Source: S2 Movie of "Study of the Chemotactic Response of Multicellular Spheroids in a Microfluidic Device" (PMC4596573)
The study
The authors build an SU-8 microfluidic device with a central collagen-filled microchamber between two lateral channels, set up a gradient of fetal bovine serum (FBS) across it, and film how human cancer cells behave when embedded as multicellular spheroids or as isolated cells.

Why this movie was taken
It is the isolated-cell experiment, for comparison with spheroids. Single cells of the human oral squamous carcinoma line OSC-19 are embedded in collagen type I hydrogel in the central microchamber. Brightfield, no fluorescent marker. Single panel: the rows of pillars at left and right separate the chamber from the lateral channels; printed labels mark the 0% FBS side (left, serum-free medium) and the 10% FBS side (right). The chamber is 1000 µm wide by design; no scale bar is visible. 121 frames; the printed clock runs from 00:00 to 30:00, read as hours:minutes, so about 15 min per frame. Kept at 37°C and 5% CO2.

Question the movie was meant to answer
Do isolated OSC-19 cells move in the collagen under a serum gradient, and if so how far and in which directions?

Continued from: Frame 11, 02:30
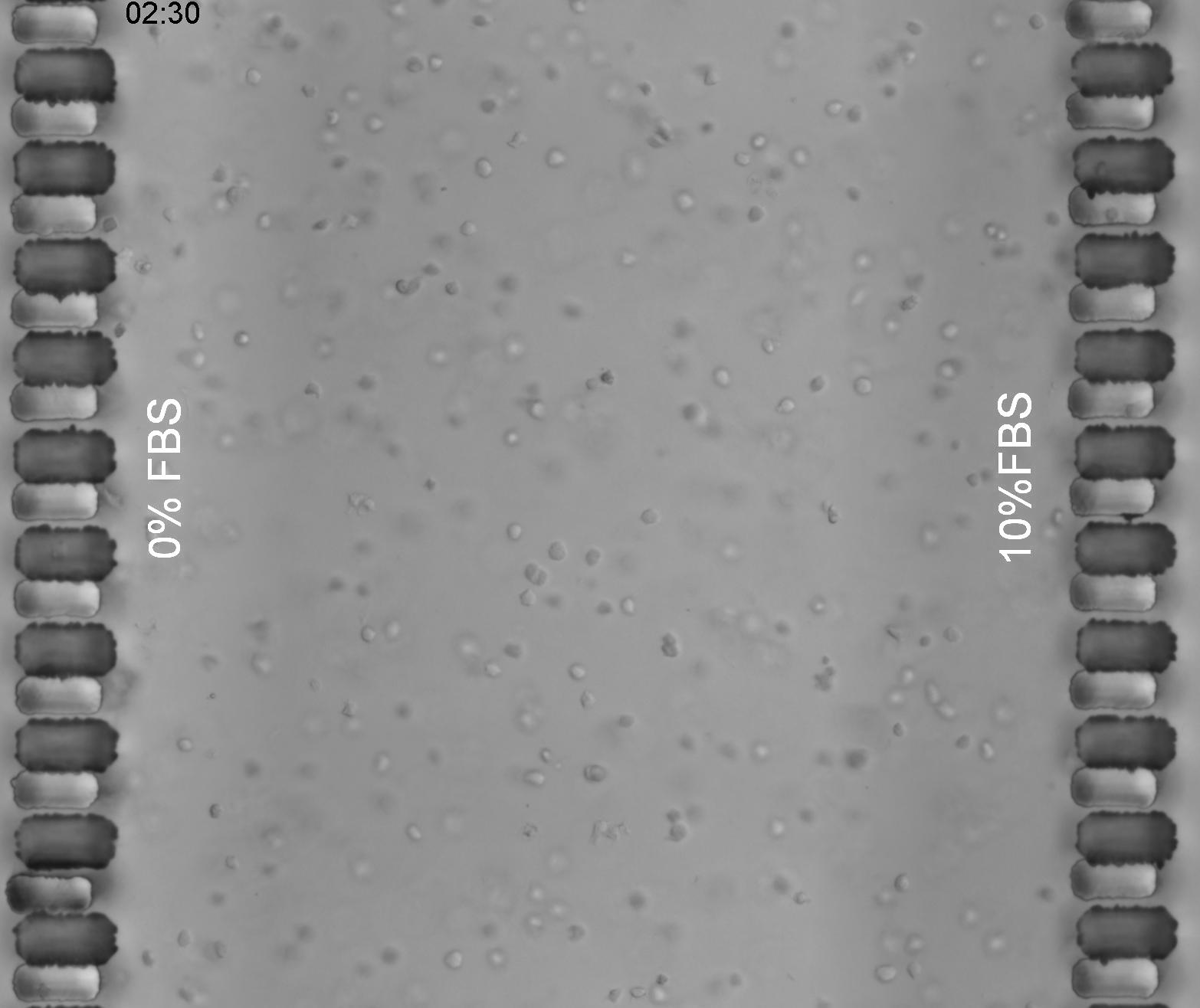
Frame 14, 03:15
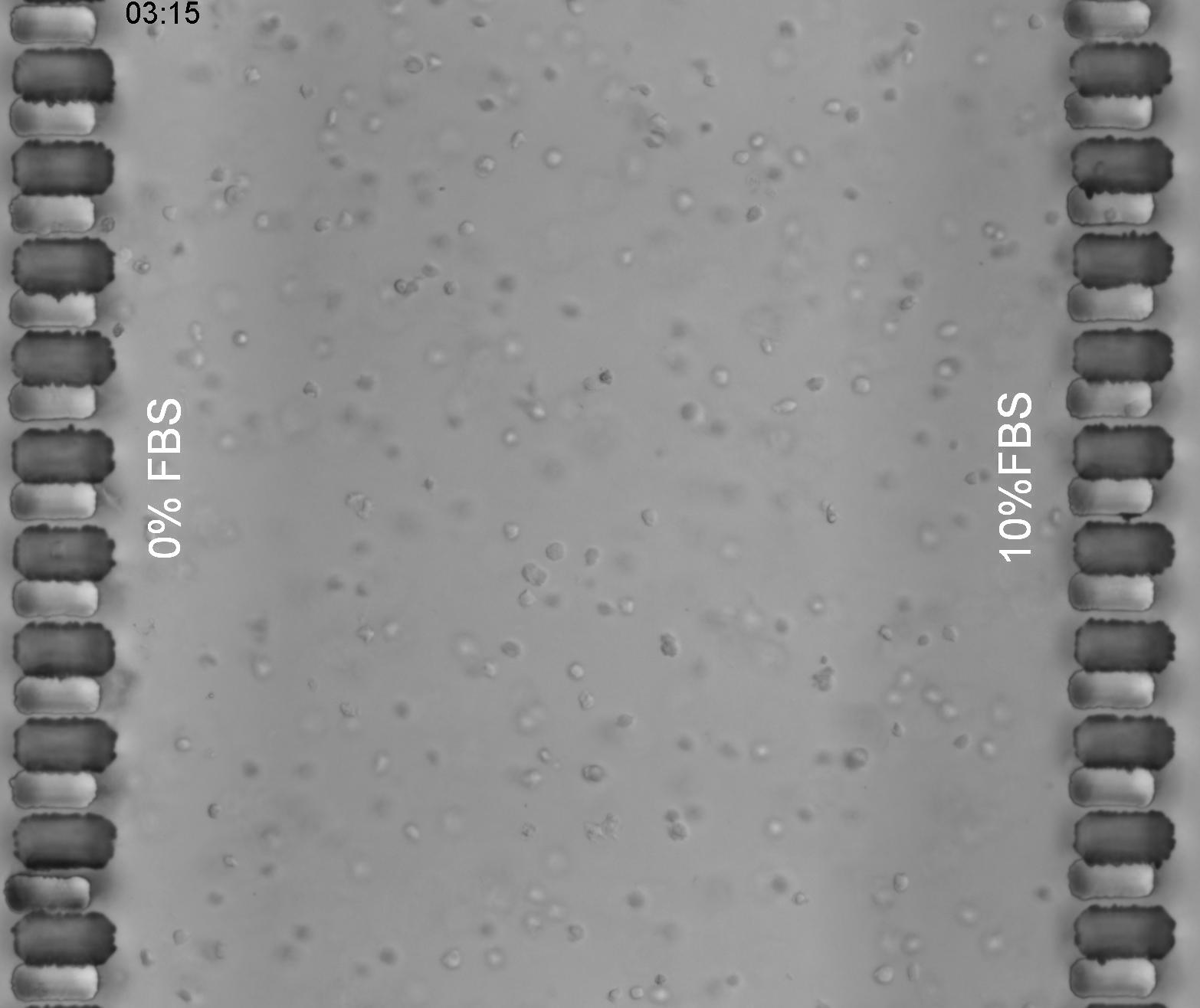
The OSC-19 cells are still cycling between stretching and rounding, and on the serum side retraction has won for now. The thin, tapered cell there held its shape for about 15 minutes, then by 03:00 had drawn back into a compact, slightly angular body and stayed that way. Adhesions at its tips probably let go, so that cortical actomyosin tension could pull the body together. The two cells lying end to end below it also look shorter, though they are blurred. This corrects my last note: that elongation was not stable polarisation.

Other cells are not in step. A rounded cell in the upper serum-side half has become oval and tapered, while an irregular cell in the serum-free half has smoothed into a rounder body. Opposite changes on both sides of the chamber suggest intrinsic protrusion and contraction rather than a serum response. Once the shared drift with the pillars is discounted, cells keep their neighbours and show no clear migration in either direction.

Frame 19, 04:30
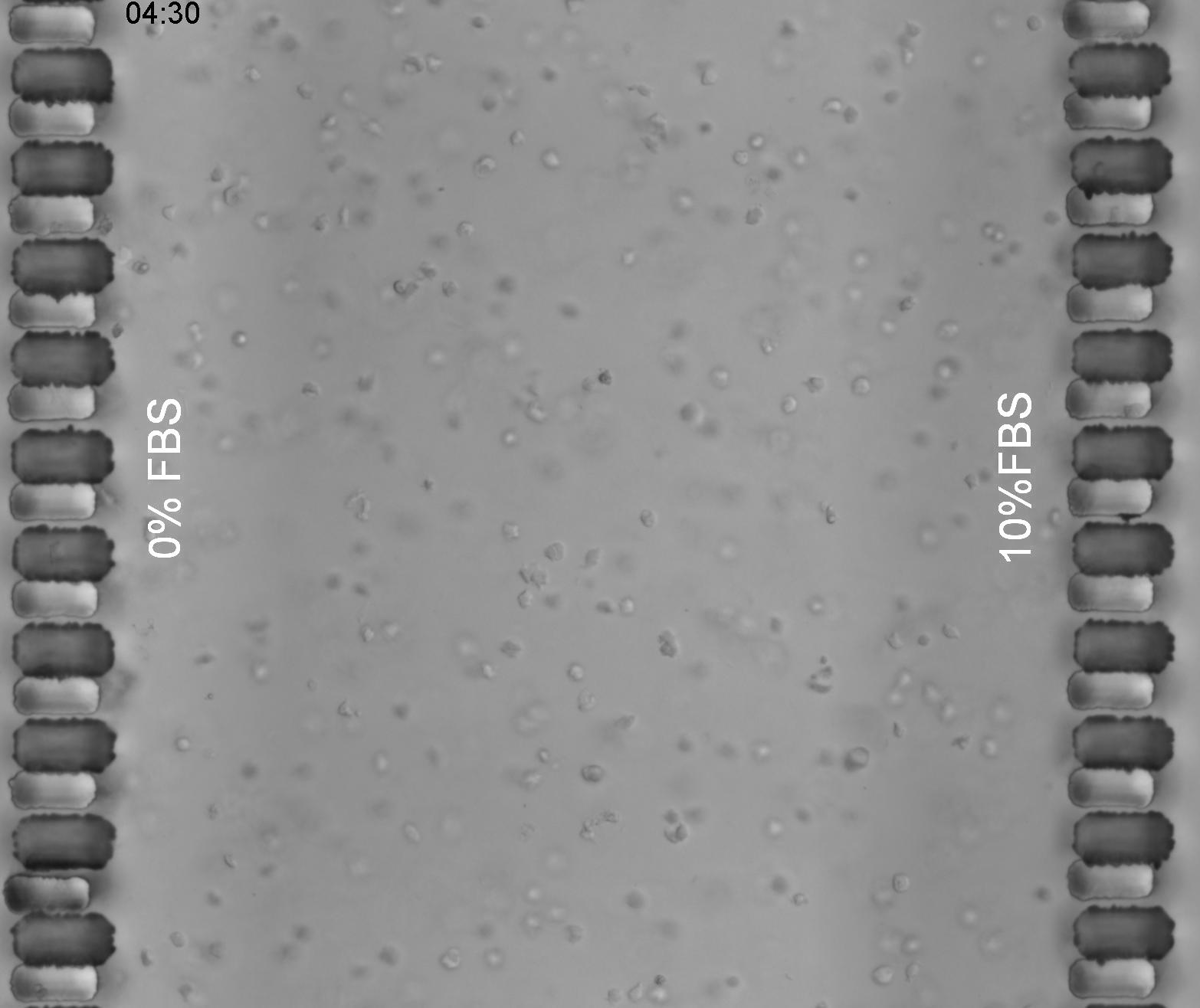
At least one OSC-19 cell may now be converting shape change into a short step through the collagen. In the lower serum-side half, a compact cell with a small point broadens into a paler, curved body. Between about 03:30 and 04:30 its centre shifts roughly 10 µm, half a cell diameter or a little more, obliquely toward serum, narrowing the gap to a neighbour that stays put. That would fit a protrusion gripping fibrils while contraction draws the body after it. Spreading on one side, or a turn in depth, could also move its apparent centre, and one short step does not establish chemotaxis.

Elsewhere, shape still changes without travel. An oval cell higher on the serum side rounds up, while a blurred round cell nearer the pillars becomes angular. Cells in the middle and serum-free half also turn lumpier or more tapered. Most keep their spacing, so serum is not yet producing a shared migration, although it may support this activity generally.

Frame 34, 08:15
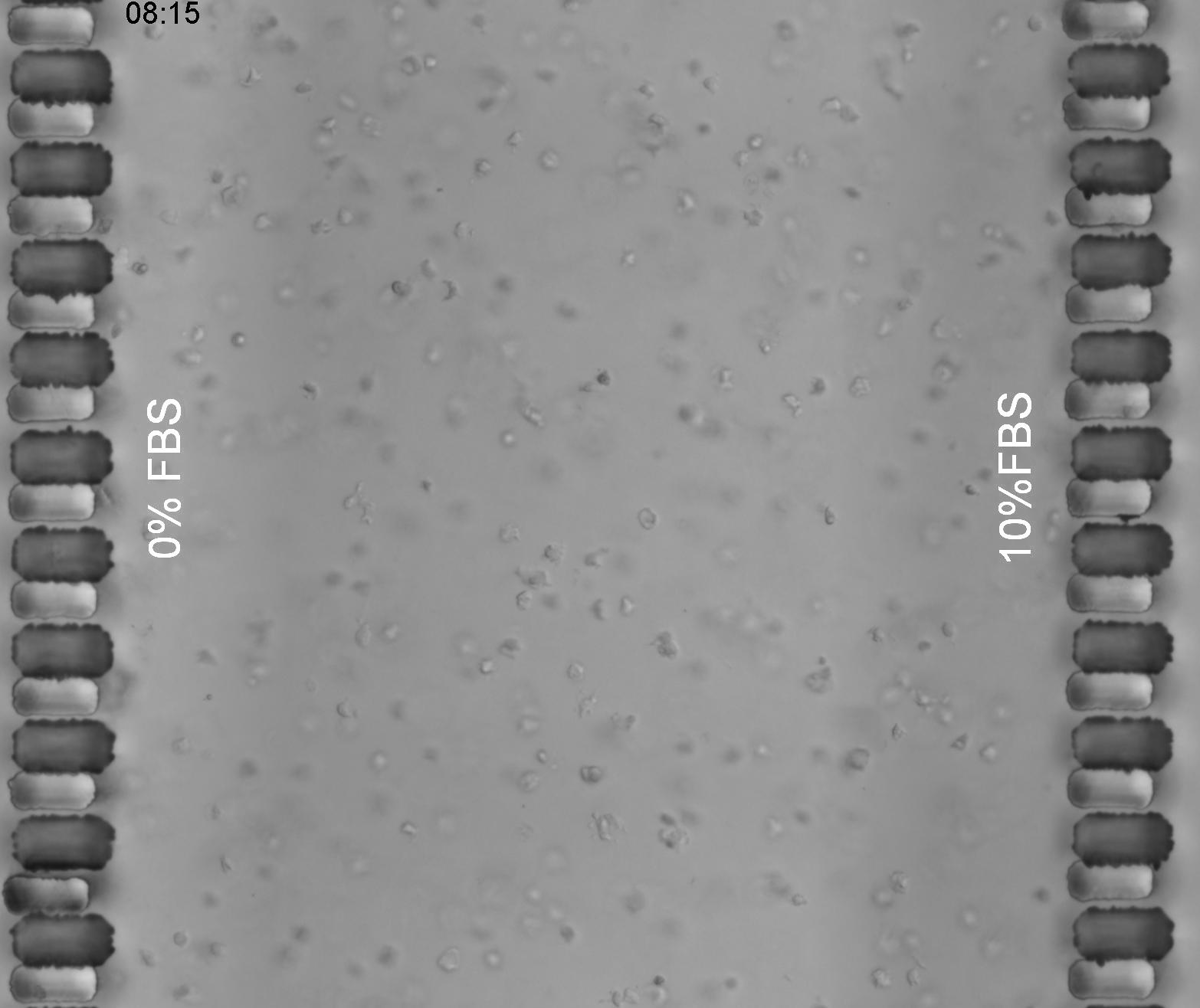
Over these nearly four hours, more OSC-19 cells become angular or tapered and seem to work harder against the collagen, but they do not flow toward serum. In the serum-side lower half, the cell that had stepped toward serum gives the ground back within half an hour, by about 05:00, then edges the other way until about 07:00. It ends some 15 µm farther from its serum-side neighbour than at 04:30. Its traction moved the body but had no persistent direction.

The stretched pair in the lower middle has drawn together into a broad, ragged cluster. The two were already distinct, touching bodies at the start, so this is probably contraction across a contact between two cells rather than daughters of a late division. In the serum-free half, one compact body instead extends from about 06:30 into connected or closely apposed lobes; it could be one cell stretching or two pulling apart. Angular cells are found on both sides, fitting maturing adhesion to collagen rather than chemotaxis.

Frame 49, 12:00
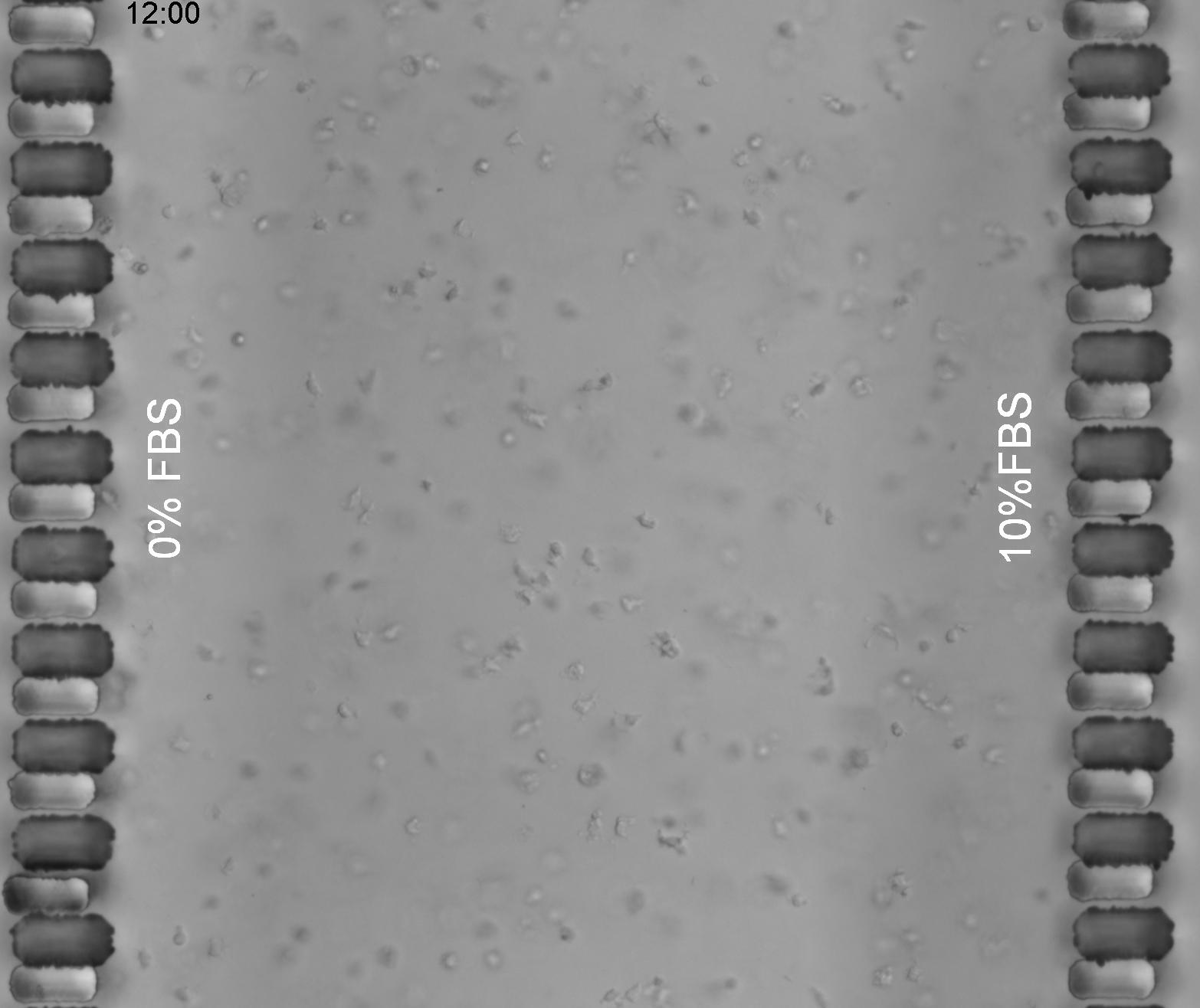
The OSC-19 cells are moving from rounded toward spread, mesenchymal-like shapes, so more of them are probably gripping collagen through integrins and pulling on it. In the lower serum-side half, a compact cell stays small and dense until about 10:00, then by 10:45 has drawn out into thin processes and by 12:00 is a pale arch. Its serum-side neighbour grows a tapered extension in the same period. These shapes last longer than the earlier brief stretching and rounding, so the adhesions behind them probably hold longer.

Cells far from serum do the same: one near the serum-free side thins into a spindle, and a cell or clump in the upper middle becomes star-shaped, with several protrusions competing rather than one leading edge. Long axes point in varied directions, and cells remain near where they were embedded, so adhesion and spreading are advancing without visible chemotaxis.

In the lower middle, the pair that stretched early and then drew together separates by about 11:15 into two ragged bodies a cell width apart. They are the same two cells pulling apart, not new daughters. A few cells go the other way: one in the upper middle and a smooth one near the bottom shrink into small, dense balls.

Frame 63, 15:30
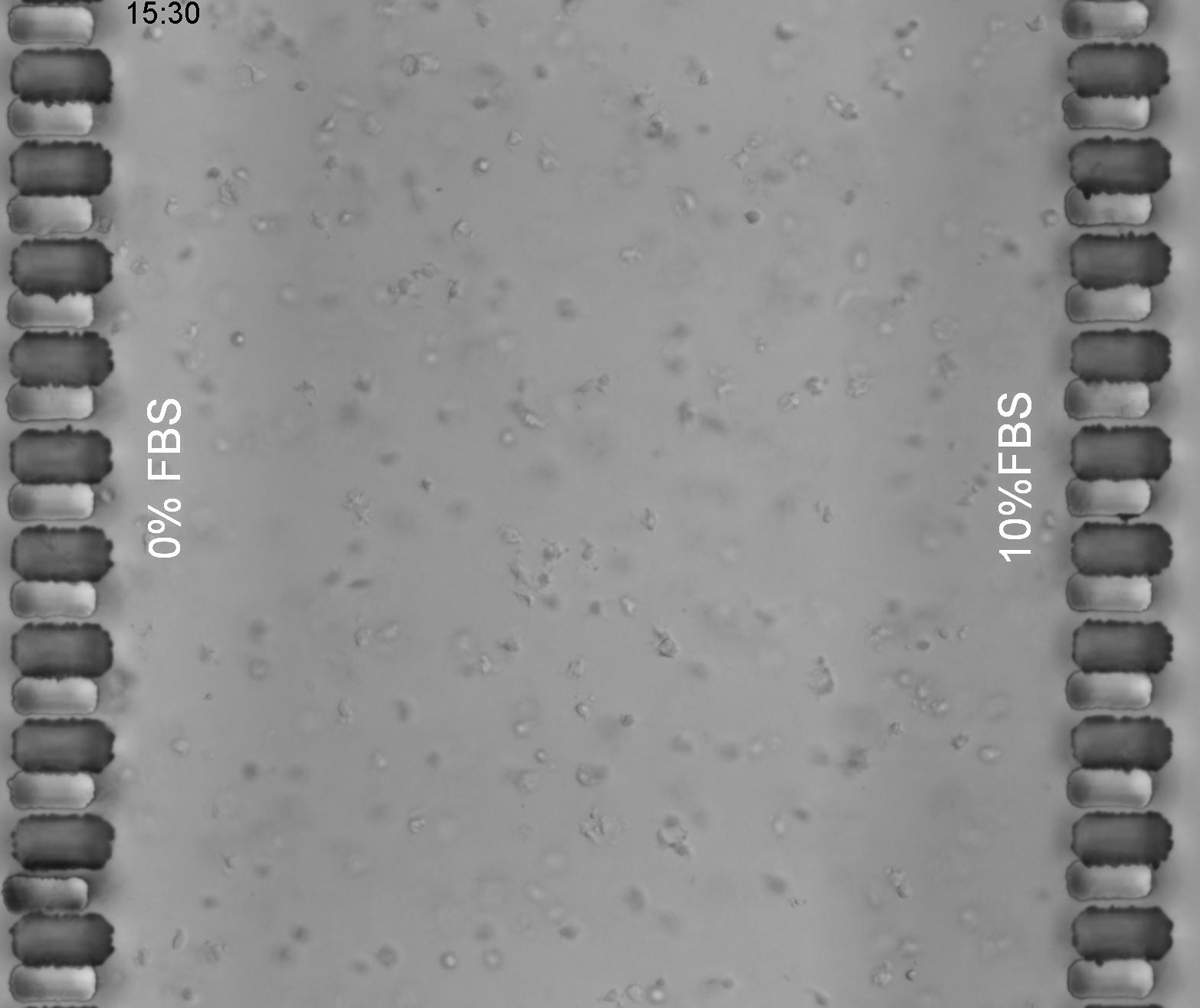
Several OSC-19 cells are letting go of their spread shapes, so their adhesions to collagen still turn over instead of maturing into lasting traction. The pale arch in the lower serum-side half keeps thin arms through 13:30, one reaching its serum-side neighbour. By 14:00 that arm is gone but a small bead stays beside the neighbour, as if the tip held collagen while the arm behind it broke or thinned away; the body is then an irregular lump. The star-shaped cell or clump in the upper middle has also drawn in most of its arms, and the spindle near the serum-free side has broadened. Meanwhile, a compact cell in the upper serum-side half has spread into several points.

A few cells collapse and do not re-extend. An irregular cell in the upper serum-side half is round and dense by 12:30, and one near the serum-free side by 13:15; both stay so to 15:30. Sustained contraction or early death would fit.

The two bodies in the lower middle have come together again into one lumpy cluster, so their separation was reversible. Cells keep their neighbours and no drift toward serum appears, so contractile work is still yielding little net movement.

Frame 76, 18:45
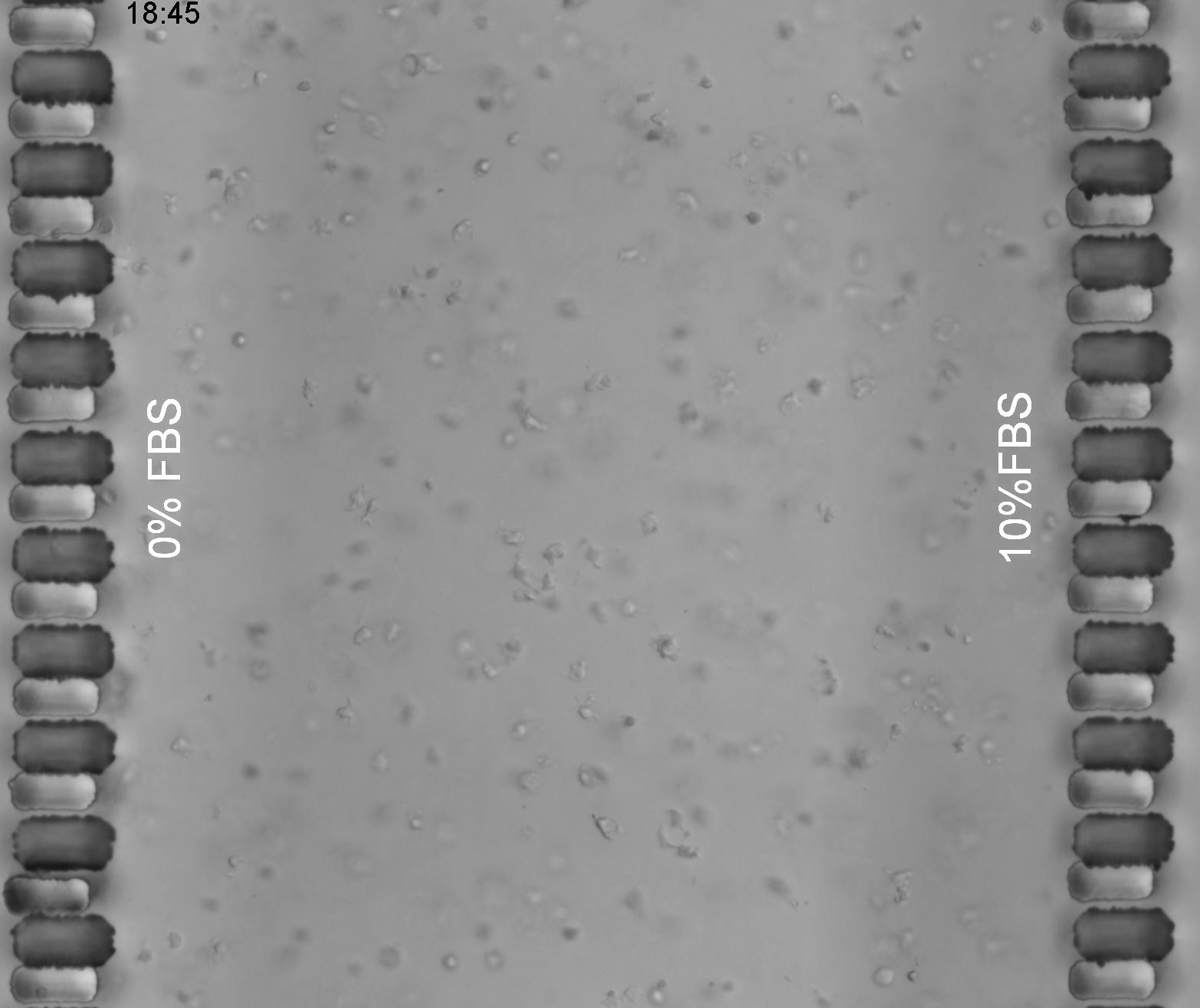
One OSC-19 cell in the lowest part of the serum-side half is probably entering mitosis. It is ragged at 17:00, but by 17:15 is a large, smooth, pale sphere, and it keeps that form to 18:45. Mitotic cells round up this way by stiffening the cortex and raising internal pressure (PMC7423972); two daughters would confirm it.

A different kind of rounding occurs higher on the serum side, where a lumpy cell between two irregular neighbours keeps its form until 18:15, then by 18:30 is small, dense and still pointed. Adhesion release under actomyosin tension or early death would fit its shrinkage better than the smooth swelling of mitosis.

In the lower middle, the pair that had separated and rejoined draws into one oval outline by about 18:00–18:15. Renewed adhesion and contraction across the contact could do this without crawling. The larger cluster beside it instead opens into a looser curve. Near the serum-free side, a rounded cell becomes angular, so new protrusion does not require proximity to the serum channel. Cells keep their neighbours, and after almost 19 hours, ample time for serum to have spread into the gel, I see no collective chemotaxis.

